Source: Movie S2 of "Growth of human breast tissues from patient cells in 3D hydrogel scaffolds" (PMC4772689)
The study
The authors seed clusters of primary human breast epithelial cells, from reduction mammoplasty tissue, into 3D hydrogels made of collagen I, laminin, fibronectin and hyaluronan, with insulin, EGF and hydrocortisone and no stromal cells. They follow how the resulting organoids develop ducts and lobules.

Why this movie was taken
It is part of the live description of cell behaviour in a growing organoid. One organoid, already grown for 8 days at the outset, is filmed in a single transmitted-light (greyscale) view; there is no fluorescent marker, and no hormone or drug treatment is stated for it. Images were captured every 10 min on a heated stage with 5% CO2; playback is 8 frames per second. No clock or scale bar is visible in the frames shown. The red marks are author annotations: the curved arrow is drawn around a lobule at left, and the arrowheads point to cells of interest at the tips of two outgrowths.

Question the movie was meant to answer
What do the cells in the marked lobule and at the marked outgrowth tips do over time, and how do the outgrowths and surrounding matrix change, if at all?

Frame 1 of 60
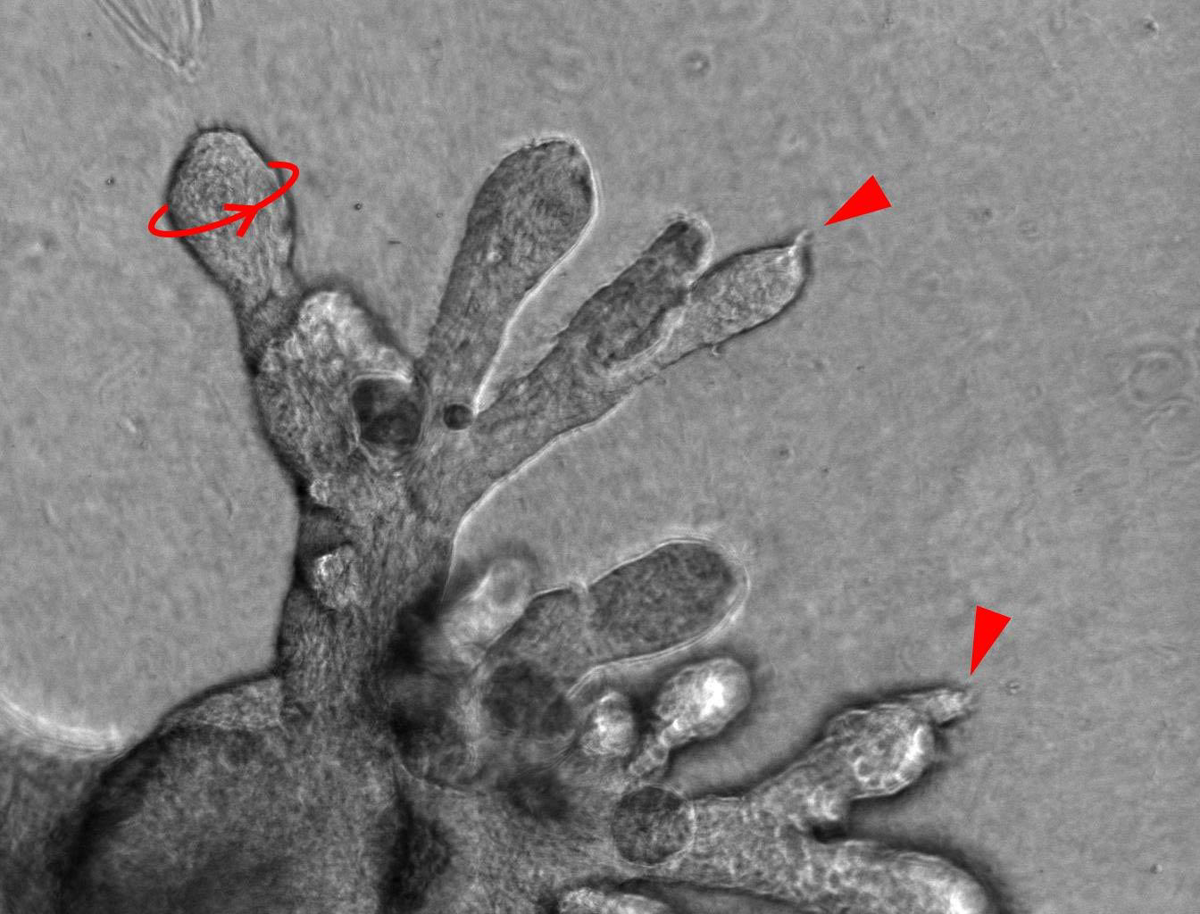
Human breast epithelial cells have rebuilt a branching, gland-like tree here after 8 days in a soft hydrogel, with no stromal cells to instruct them. A thick trunk rises from a dense, rounded body and divides into elongated ducts, several ending in swollen, lobule-like buds with smooth, sharply bounded margins. In the breast, such structures hold luminal cells inside a contractile basal/myoepithelial layer that contacts the matrix; nothing here labels these types, so that arrangement is only presumed. Collagen and laminin normally engage integrins, giving cells traction and polarity cues, while EGF and insulin support growth and motility.

The organoid is already well branched, so the movie will probe how its cells behave within established outgrowths rather than how branching starts. Most tips are blunt and rounded, as expected of cells held together as a cohesive epithelium. The two marked tips differ: each carries a narrow projection into the gel, probably one or a few leading cells probing or pulling on matrix, though a single frame cannot tell advance from retraction. The authors' curved arrow suggests cells circulate around the left lobule's axis, which this still cannot show. The surrounding gel shows no obvious tracks or aligned fibres at the tips, but fine collagen may go unresolved in transmitted light.

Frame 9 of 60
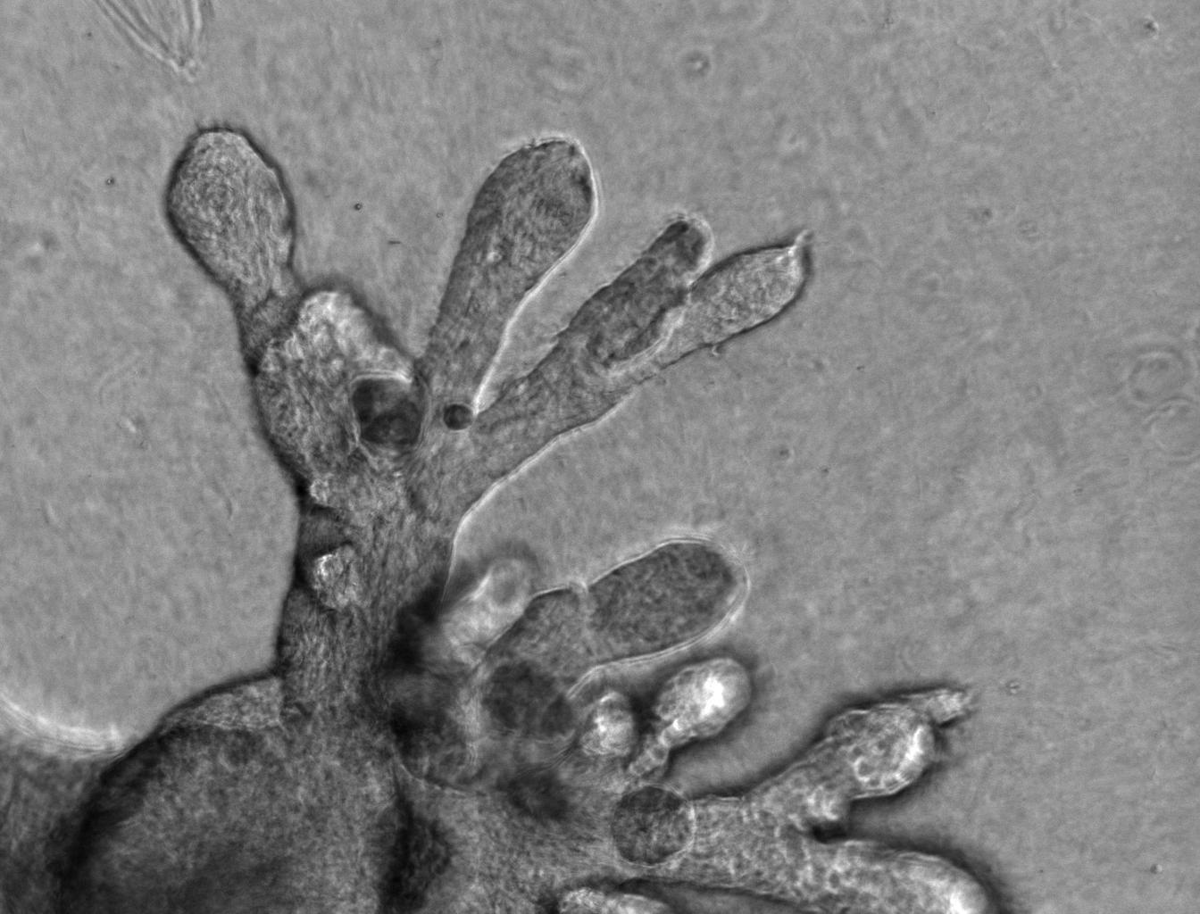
The organoid cannot be seen to change here because no new moment has been filmed: the opening image was held still to display the authors' marks. The left lobule, both marked tips with their narrow projections, and the granular cell texture inside the outgrowths are the same as before, and the gel around them shows no new track, gap or aligned fibre. The only difference is that the annotations are gone.

No biological time has therefore passed, although the frame count would suggest 80 min at one image every 10 min. Motile epithelial cells usually shift visibly in that time, but this stretch says nothing about whether the tip cells are quiescent or firmly anchored. It neither supports nor weakens the idea of rotation in the lobule or of leading cells probing matrix at the tips. With the marks removed, the lobule is now unobstructed for following its cells, and a small speck in the gel just ahead of the lower marked tip offers a fixed matrix landmark for judging advance.

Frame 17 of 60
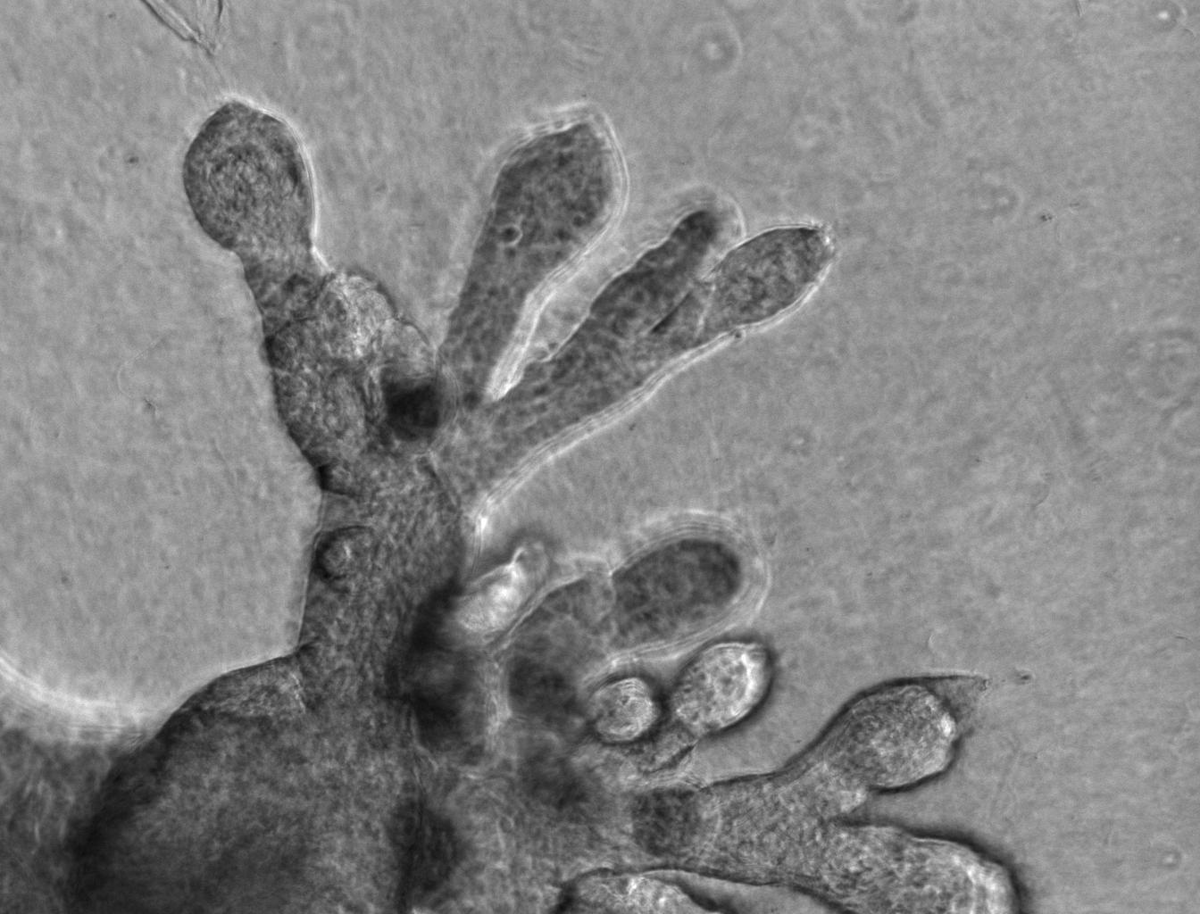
The epithelium is now visibly remodelling, with tip cells changing shape much faster than the ducts lengthen. At the lower marked tip, the ragged projection has broadened into a thin, web-like triangle drawn to a fine point, while the bud behind it has rounded up. A leading cell has probably spread a lamella into the gel and is pulling against it through integrin-actomyosin contacts. The upper marked tip has done the reverse: its hooked projection has shortened into a blunt margin. Protrusion therefore looks reversible, with little net advance in about 80 min once the shared drift of organoid and gel debris is discounted.

In the left lobule, the granular texture has rearranged from lengthwise to more swirled, and its outline is rounder. This suits circulating cells, but a focal shift also alters texture, so rotation remains unproven. The gel shows no clear track or aligned fibres. Change beginning after the marks disappeared supports the held-opening explanation.

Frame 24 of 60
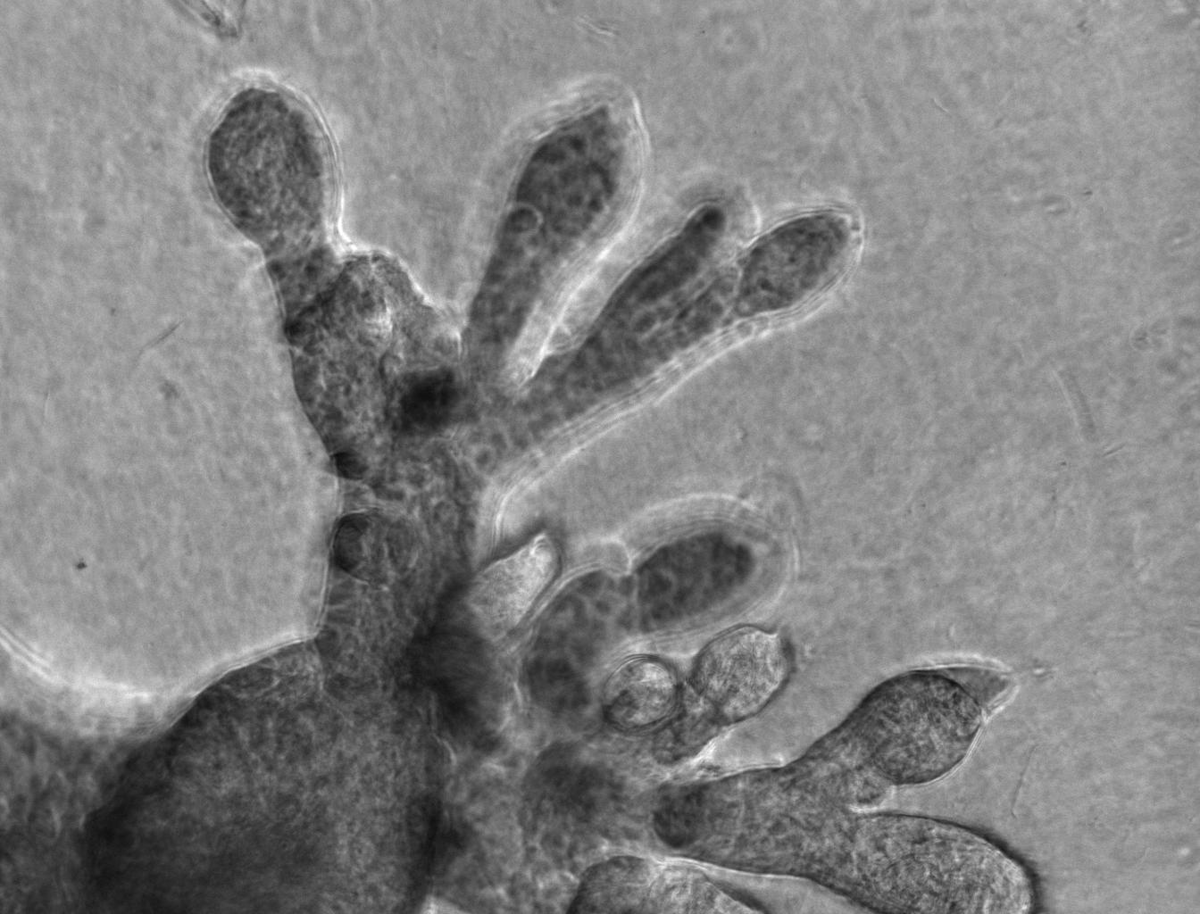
Cells inside the left lobule now move around within a steady boundary, and their motion has a shared sense. The interior texture turns on average in one direction through the whole interval, roughly 10° per hour: cells on the side facing the neighbouring duct shift toward the apex and those on the far side toward the stalk. The texture of the trunk and the gel shows no such turn. The smooth middle outgrowth turns in the same sense. Focus drifts as well, so the rate is approximate, but defocus alone should not make texture turn one way. This view catches turning about the viewing axis, which need not be the whole of the rotation the authors drew about the lobule's long axis.

The lower marked tip keeps its protrusion and gains only a little ground. The thin web has become a compact wedge with a blunt point, separated from the rounded bud by a curved border, as if one or a few cells cap the cohesive epithelium, probably held to it by cadherin junctions while integrin contacts hold the matrix. A speck of matrix just ahead of it stays in place rather than being drawn in. The upper marked tip stays blunt and has not regrown its hook. No matrix track or aligned fibre is resolved.

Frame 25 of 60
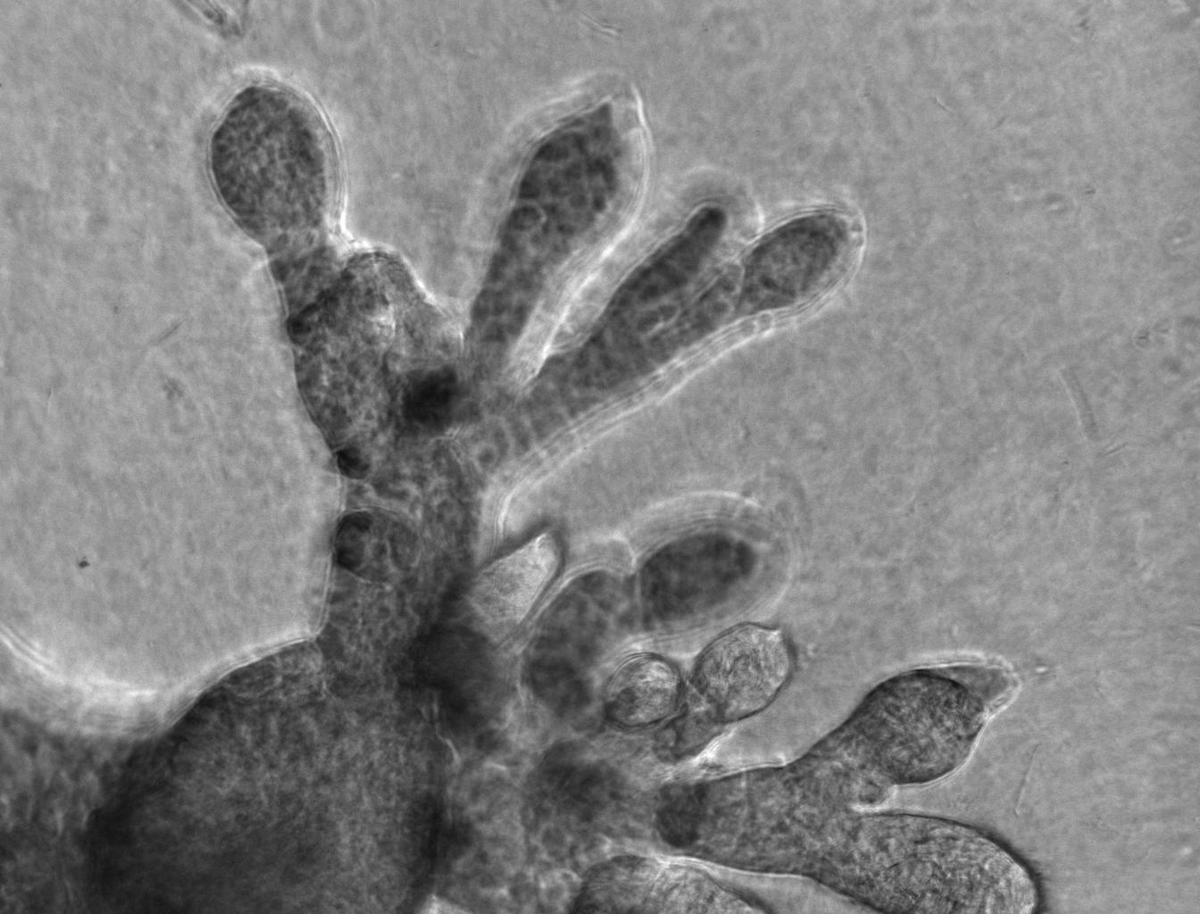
The organoid holds its form over this single 10 min step. The ducts, the left lobule and both marked tips keep their outlines apart from a small shift shared with debris in the gel. The lower tip's wedge still caps its rounded bud and its point has not measurably advanced or withdrawn, while the upper tip remains blunt. The leading cell therefore probably still grips the matrix, but one interval cannot separate steady traction from a pause.

Inside the left lobule the granular pattern changes much more than in the neighbouring duct or trunk while the smooth margin persists, as would happen if cells kept exchanging places within an intact epithelial boundary. The average turn over this step has the same sense as before, although one step is weak evidence and a slight focal shift contributes. I cannot follow individual cells around the lobule, so its rotation about the long axis remains unproven. The gel shows no new track or fibre alignment.

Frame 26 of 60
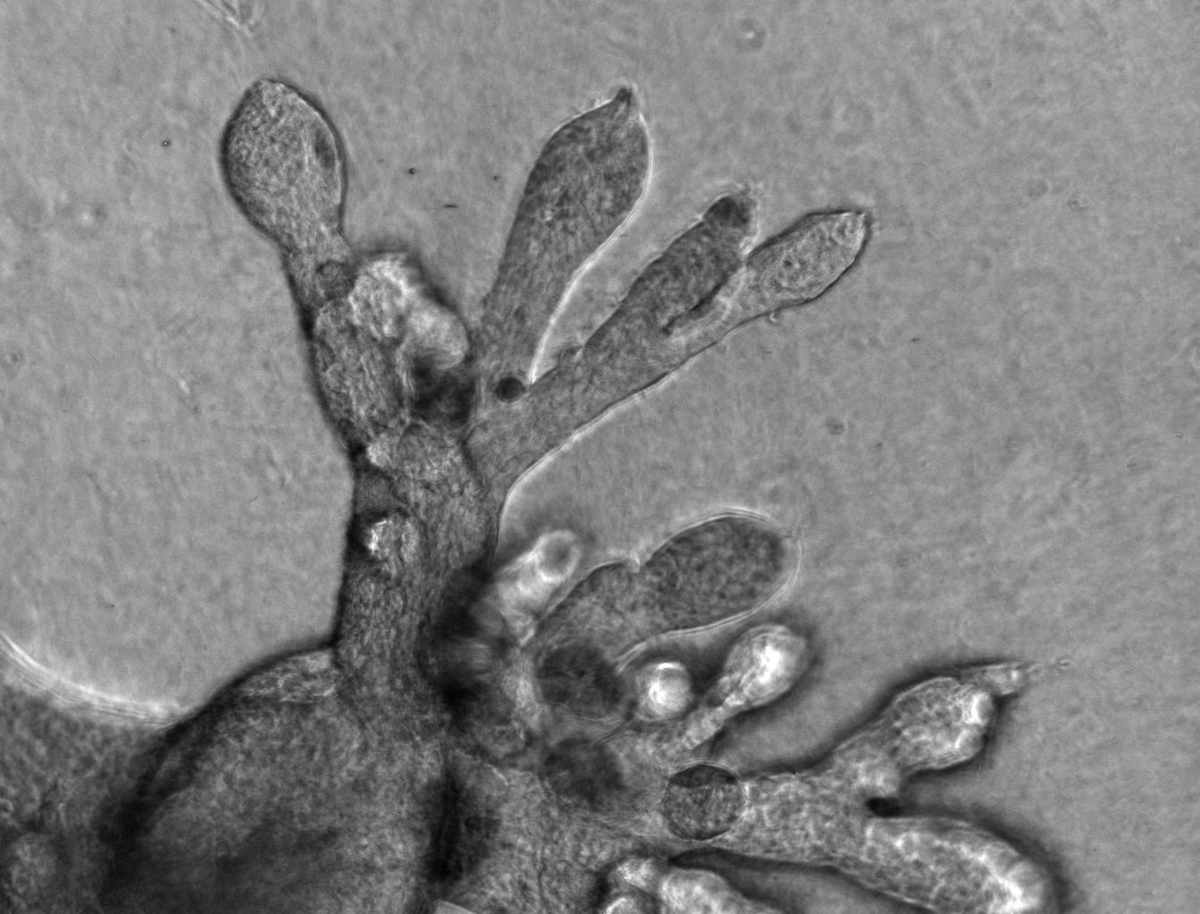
The organoid keeps its branching plan, and most of the abrupt change in this step comes from a new focal plane: even the gel debris differs, the upper ducts sharpen, and the lower branches turn bright. The swollen-looking buds and lost halos are therefore not evidence of rapid growth or shrinkage.

At the lower marked tip, the leading cell's broad wedge now appears as a narrow process with a fine, beaded extension reaching into the gel. It could be a thin protrusion, a retraction fibre or a matrix strand under tension. A faint speck already lay just ahead of the tip, so sudden extension is unproven, especially after the organoid's sideways shift.

Several upper outgrowths now end in small points, so the earlier reading of a blunt, retracted upper tip may partly have reflected focus. The left lobule's smooth boundary persists around fine granular cells, but this step cannot test rotation.

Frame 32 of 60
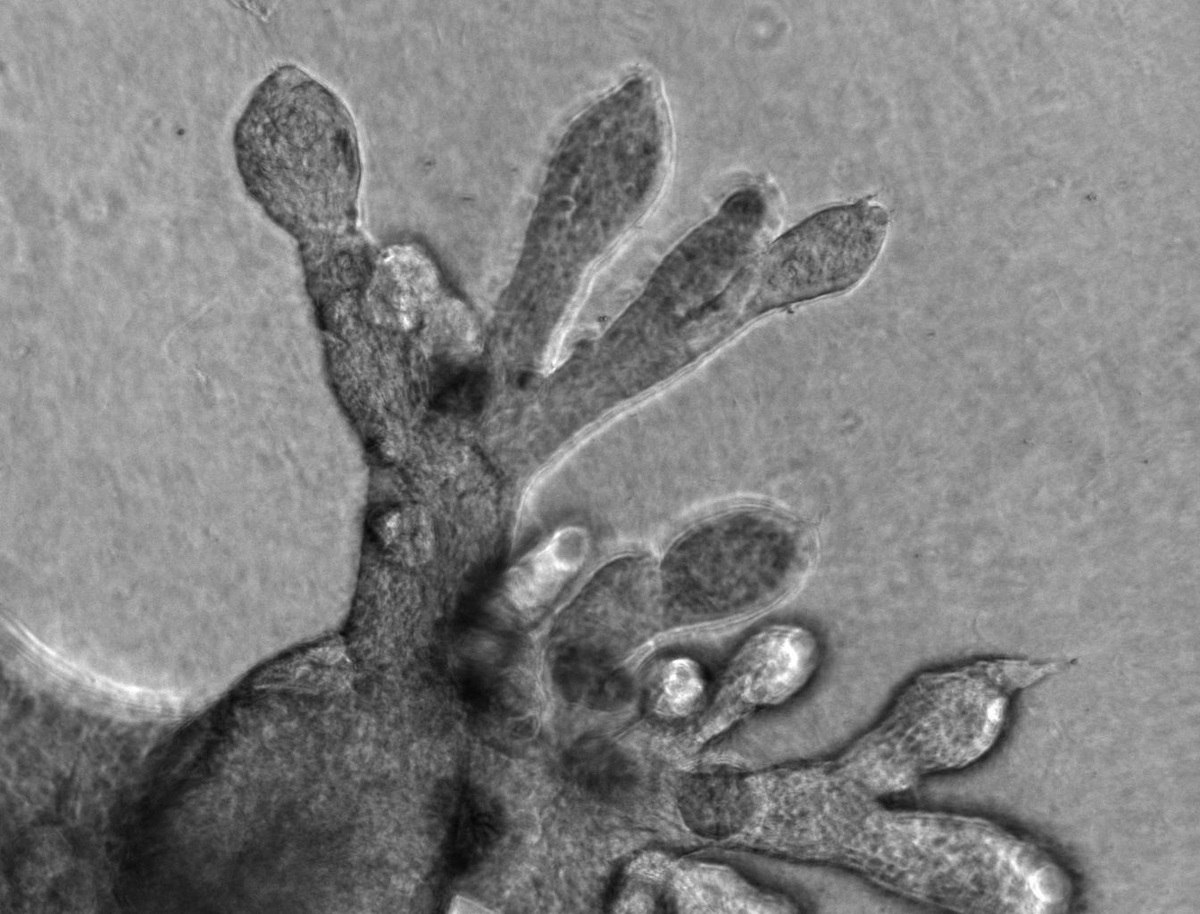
The leading cell at the lower marked tip extends its process until it meets a speck in the matrix ahead of it. At the start a gap of about a quarter of the bud's width, bridged only by fine strands, separates the two; about an hour later a continuous, tapering process ends on the speck. The speck and nearby gel keep pace with distant gel, so the cell probably grew along its strands to a foothold rather than hauling the matrix in. The bud itself is not visibly towed forward.

Cells in the left lobule keep circulating within its outline. The interior texture turns in the same sense as before, about 7° per hour, and shifts from place to place by roughly a tenth of the lobule's width per hour. The dark, cell-sized patch at the margin facing the neighbouring duct stays there and narrows as focus changes, so it does not track this motion. The middle outgrowth turns in the same sense, the lower marked bud in the opposite one, while the gel does not turn, which suggests each bud circulates independently. Alveoli of other human mammary organoids also rotate, in either direction (PMC10903482).

The upper marked tip carries a small spur again; its rounder end may be focal. On the broad middle outgrowth, the boundary running inward from the notch is probably a fold brought into focus.

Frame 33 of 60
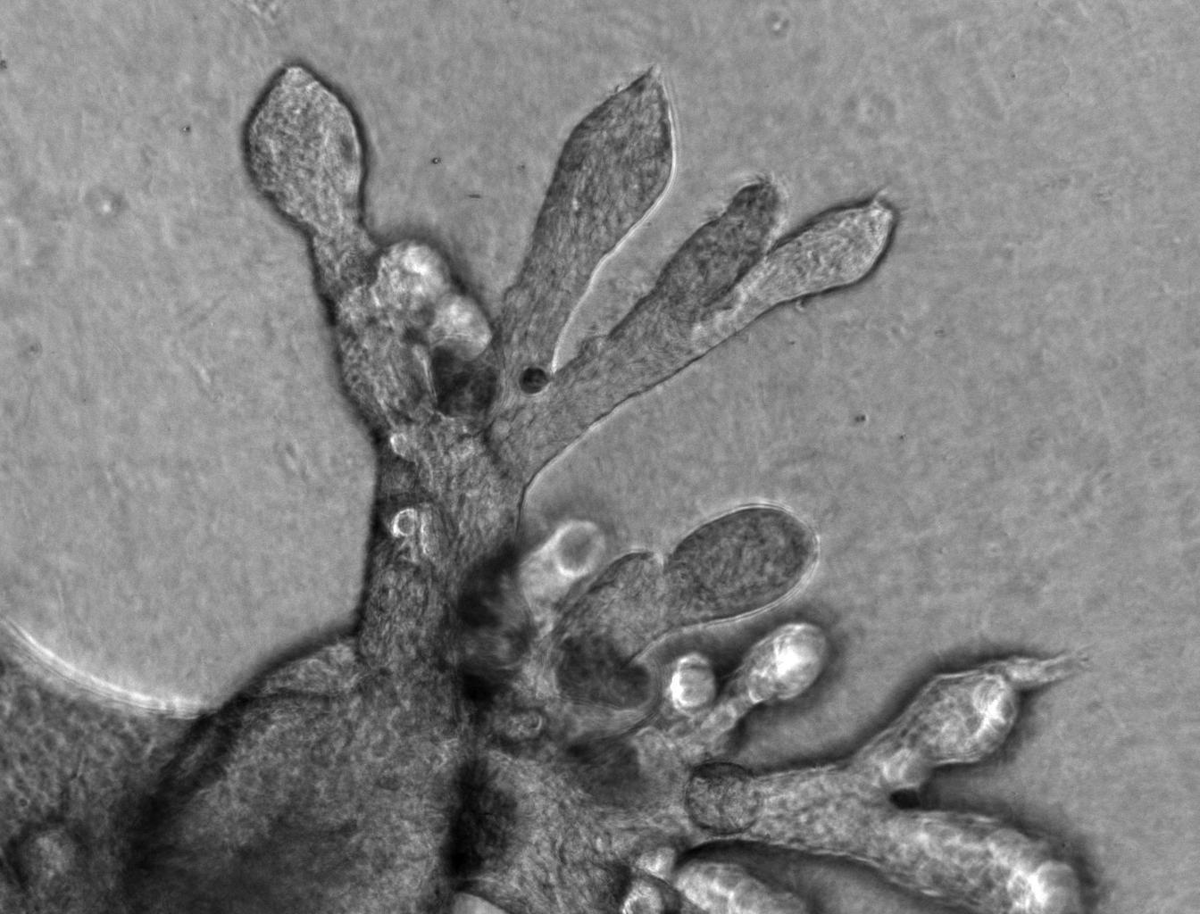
The organoid keeps its architecture through this 10 min step. Most of the difference comes from a focal jump that changes duct halos and gel debris together, so the slimmer-looking ducts and brighter buds do not show shrinkage or growth.

The new plane reveals fine lengthwise streaks along the upper ducts, suggesting surface cells elongated along the duct axis. Basal/myoepithelial cells can look like this, but nothing here identifies them. At the fork between two upper ducts, a round, dark, cell-sized body is sharp again, in the place it held at the start of the movie. It is a persistent structure that focus hides and reveals: a rounded or dying cell, or a small bud seen end-on.

The upper marked tip looks angular and bears a hooked spur. It had none when last seen in a similar plane about an hour earlier, so the tip cell has probably regrown a protrusion. The lower leading process looks narrower and frayed but still reaches the matrix speck ahead of it, with no net advance beyond the shared drift. The middle outgrowth's internal boundary has faded while its notch remains, favouring a fold over a deepening cleft. Lobule rotation cannot be judged across this refocusing.

